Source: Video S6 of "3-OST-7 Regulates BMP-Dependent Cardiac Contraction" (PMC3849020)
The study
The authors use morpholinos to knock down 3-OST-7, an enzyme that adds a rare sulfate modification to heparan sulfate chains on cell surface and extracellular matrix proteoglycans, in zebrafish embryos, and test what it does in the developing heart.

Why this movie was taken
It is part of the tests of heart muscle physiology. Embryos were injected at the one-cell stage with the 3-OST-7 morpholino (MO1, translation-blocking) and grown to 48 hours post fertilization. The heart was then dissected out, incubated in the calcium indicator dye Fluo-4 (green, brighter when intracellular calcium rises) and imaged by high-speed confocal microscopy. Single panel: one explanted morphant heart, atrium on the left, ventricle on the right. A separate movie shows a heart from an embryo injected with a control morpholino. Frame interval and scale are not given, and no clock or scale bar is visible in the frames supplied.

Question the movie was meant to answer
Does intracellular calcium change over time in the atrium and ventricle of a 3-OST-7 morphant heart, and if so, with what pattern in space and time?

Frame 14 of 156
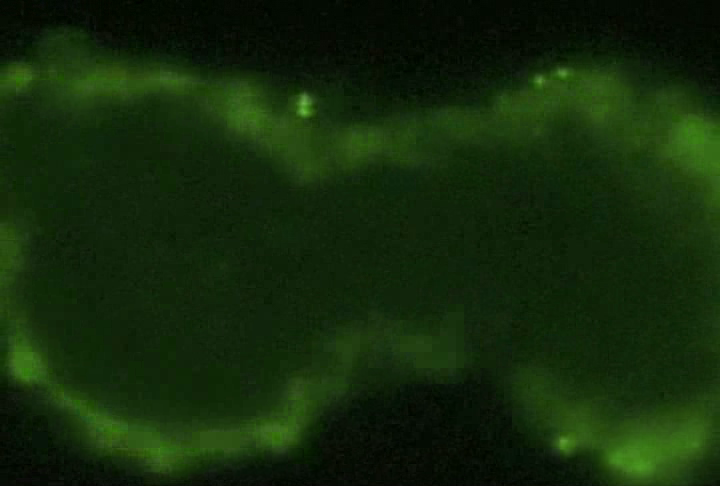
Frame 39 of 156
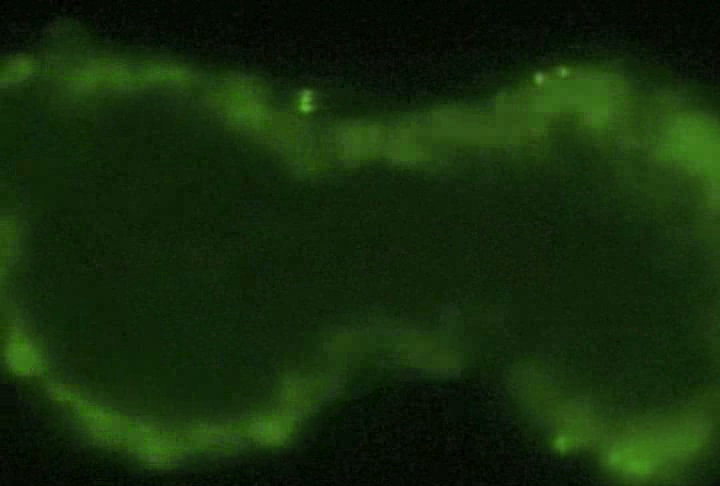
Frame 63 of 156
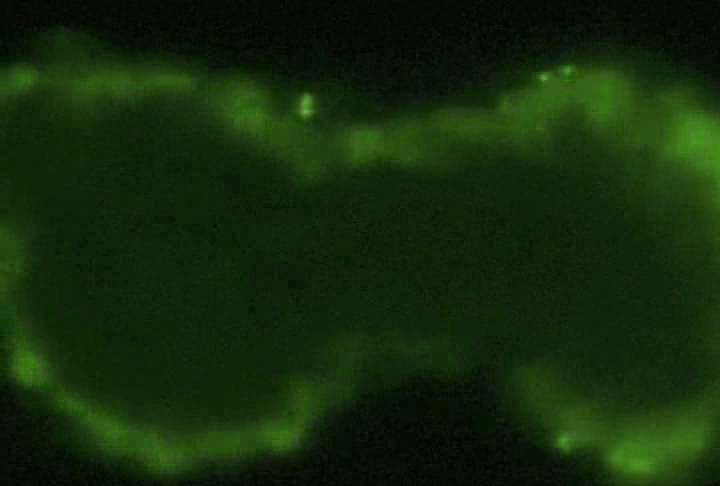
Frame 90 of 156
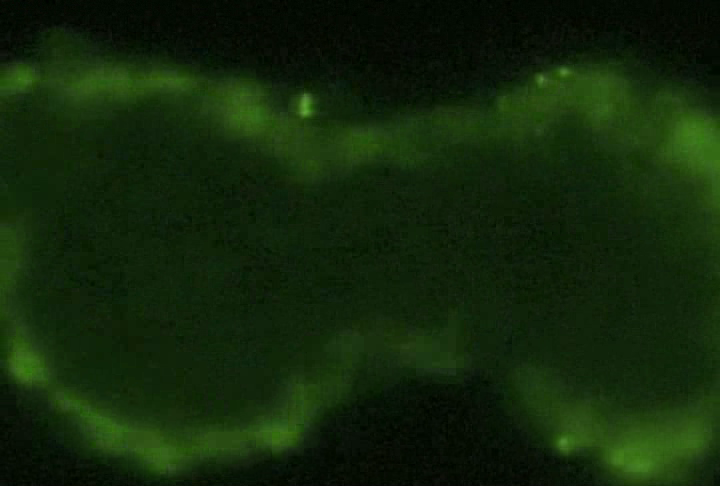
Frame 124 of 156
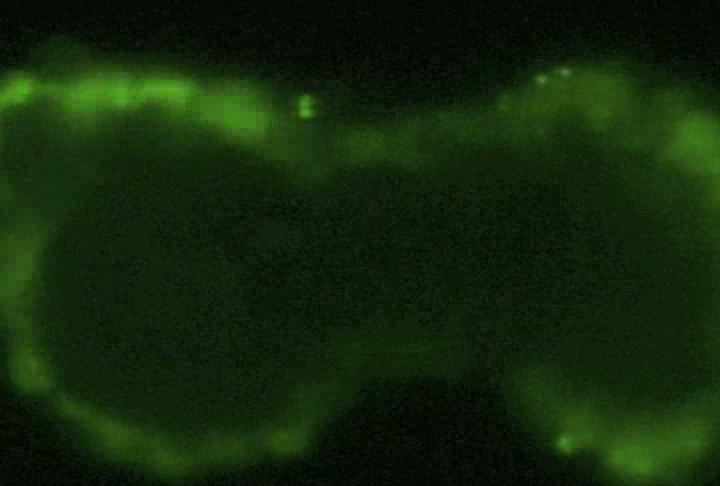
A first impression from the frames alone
Delay is concentrated at one step, leaving the distal canal lit as an island after the shoulder has recovered. In the slow beats (near frames 54 and 107) the distal segment is raised while the adjoining shoulder has already dimmed, with no visible front creeping across in between. In rested beats (frames 39 and 76) shoulder and distal canal are raised together. Uniform slow conduction should show a continuous front; a discrete step fits poorly coupled cells charging a larger downstream group, or a canal focus that fires on its own. If real, the canal has a sharp electrical border in this section. Small out-of-plane paths and compression blocks are alternatives.

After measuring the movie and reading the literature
Skipped heartbeats arise inside one canal wall
In one knockdown fish heart the calcium wave stopped at the same short stretch of the inner canal wall in 3 of 11 beats and crossed it after waits of 1 to 7 frames in the other 8, a grouped-beat rhythm fault (Wenckebach block) that the source paper does not mention.

Three limits come first. This is one heart. There is no voltage record and no 3D view. And the test of step against creeping front came out only partly in favour of a step.

What is seen is a grouped rhythm. The atrium beats about every 13 frames. Of 11 scorable atrial waves, 8 reach the distal canal and ventricle and 3 do not. Waits from shoulder to distal canal run 3.8, drop, 1.3, 7.0, drop, 1.9, 4.1, 5.8, drop, 1.0, 3.7 frames. The wait lengthens in 4 of 4 consecutive conducted beats and is shortest after 3 of 3 drops. That is Wenckebach block.

The first reader's island is real. In 12 of 12 beats the wave reaches the canal crest within 0.8 frame of the shoulder. In 3 of 3 drops it fades over the next 40 px or so. In slow beats the shoulder is down to 5-15% of its range while the distal canal is at 73-98% (frames 54, 56, 107); after a rest both are up (frames 39, 76).

'One discrete step' goes too far. With noise matched, a front creeping over 35 px or more fits poorly, but one creeping over 20 px under strong blur fits about as well as a step. On the outer wall a staged front can be seen in 3 of 3 rested beats. About a third of the delay variation lies downstream. I claim only a narrow inner-wall border in this heart.

A canal focus firing on its own is unlikely: simulated foci rarely give such narrow, tightly ordered delays (P 0.00016), although two simpler statistics did not separate the two. Weak coupling, load mismatch, slow recovery and an out-of-plane path remain untested.

The block is absent from the control explant, the intact morphant and the intact control. Isolation alone can provoke block in adult fish hearts, so the knockdown cannot be blamed.

The paper calls these waves similar to control and conduction normal. Figure 2 shows three regular beats and single-cycle maps from other preparations. One morphant ventricle with a 2829 ms cycle appears to be left out of the Table S2 mean, a hint worth asking about but no proof.

The kind is known: a growing step delay before a drop in the rabbit AV node and intermittent block in non-contracting zebrafish hearts. What remains new is its place in a 48-hour canal wall, in one heart.

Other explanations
1. Independent canal focus (0.05). For it or neutral: shuffled foci reach the same rank correlation 21% of the time, and the gap between conducted and dropped recovery intervals arises in 44% of simulated foci. Against it: delay range P 0.005, curve tightness P 0.0017, curve R2 P 0.014, range and tightness together P 0.00016; these statistics were chosen after seeing the data. A focus entrained by the atrium cannot be told from block without voltage.

2. Slow continuous front at the border (0.35). Not excluded within about 20 px; disfavoured at 35 px and over. A staged front is seen on the outer wall in 3 of 3 rested beats.

3. Out-of-plane path (0.2 as the reason the border looks sharp). Not testable in one plane.

4. Compression or motion artefact (under 0.03 for the event). Distal upstrokes are 8-16 grey levels against about 1, in 8 beats, each followed by the ventricle. Compression may sharpen the edge.

5. Explantation, dye or temperature as the cause (0.45). The one control explant conducts 1:1, but one heart per condition decides nothing.

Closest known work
Nearest: PMC10154624 (opened), Choi, Ziv and Salama 2023, rabbit AV node. Same: step delay between atrium and node grows (26 to 89 ms) before a drop while onward conduction stays fairly stable. Differs: adult, paced, voltage. There the step is 69 against 46 ms onward at the longest delays, so a split like the one here is not new.

PMC2430899 (opened), Chi et al. 2008: AV delay by 36-48 hpf; AV block in hobgoblin at 48 hpf; block in dococ; intermittent block just beyond the canal in sih/tnnt2 and weak-contraction mutants. Same: intermittent block in a poorly contracting zebrafish heart. Differs: sih was imaged at 100 hpf and block placed in ventricle; no lengthening-then-drop sequence in the passages read.

PMC5747520 (opened): cell-by-cell calcium map; slow AV canal, unchanged from 36 to 52 hpf; no block in passages read.

PMC8558220 (opened): zebrafish AV canal expresses low-conductance connexins and pacemaker genes.

PMC10969970 (opened): 2:1 AV block in popdc1 mutant hearts and 20% of wild-type isolated adult hearts.

Left as new: lengthening-then-drop block placed within the inner canal wall of one 48-hour zebrafish heart.

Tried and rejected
Delay-recovery rank correlation (rho -0.93) as proof of conduction: 21% of independent foci match it. Separation of recovery intervals between conducted and dropped beats: 44% of foci give it. Step-against-creep at low simulated noise: replaced by the noise-matched version, which weakened the step. Mean brightness of S7 and S8: colour-coded, hue decoded instead. Delays in ms: frame interval not given.

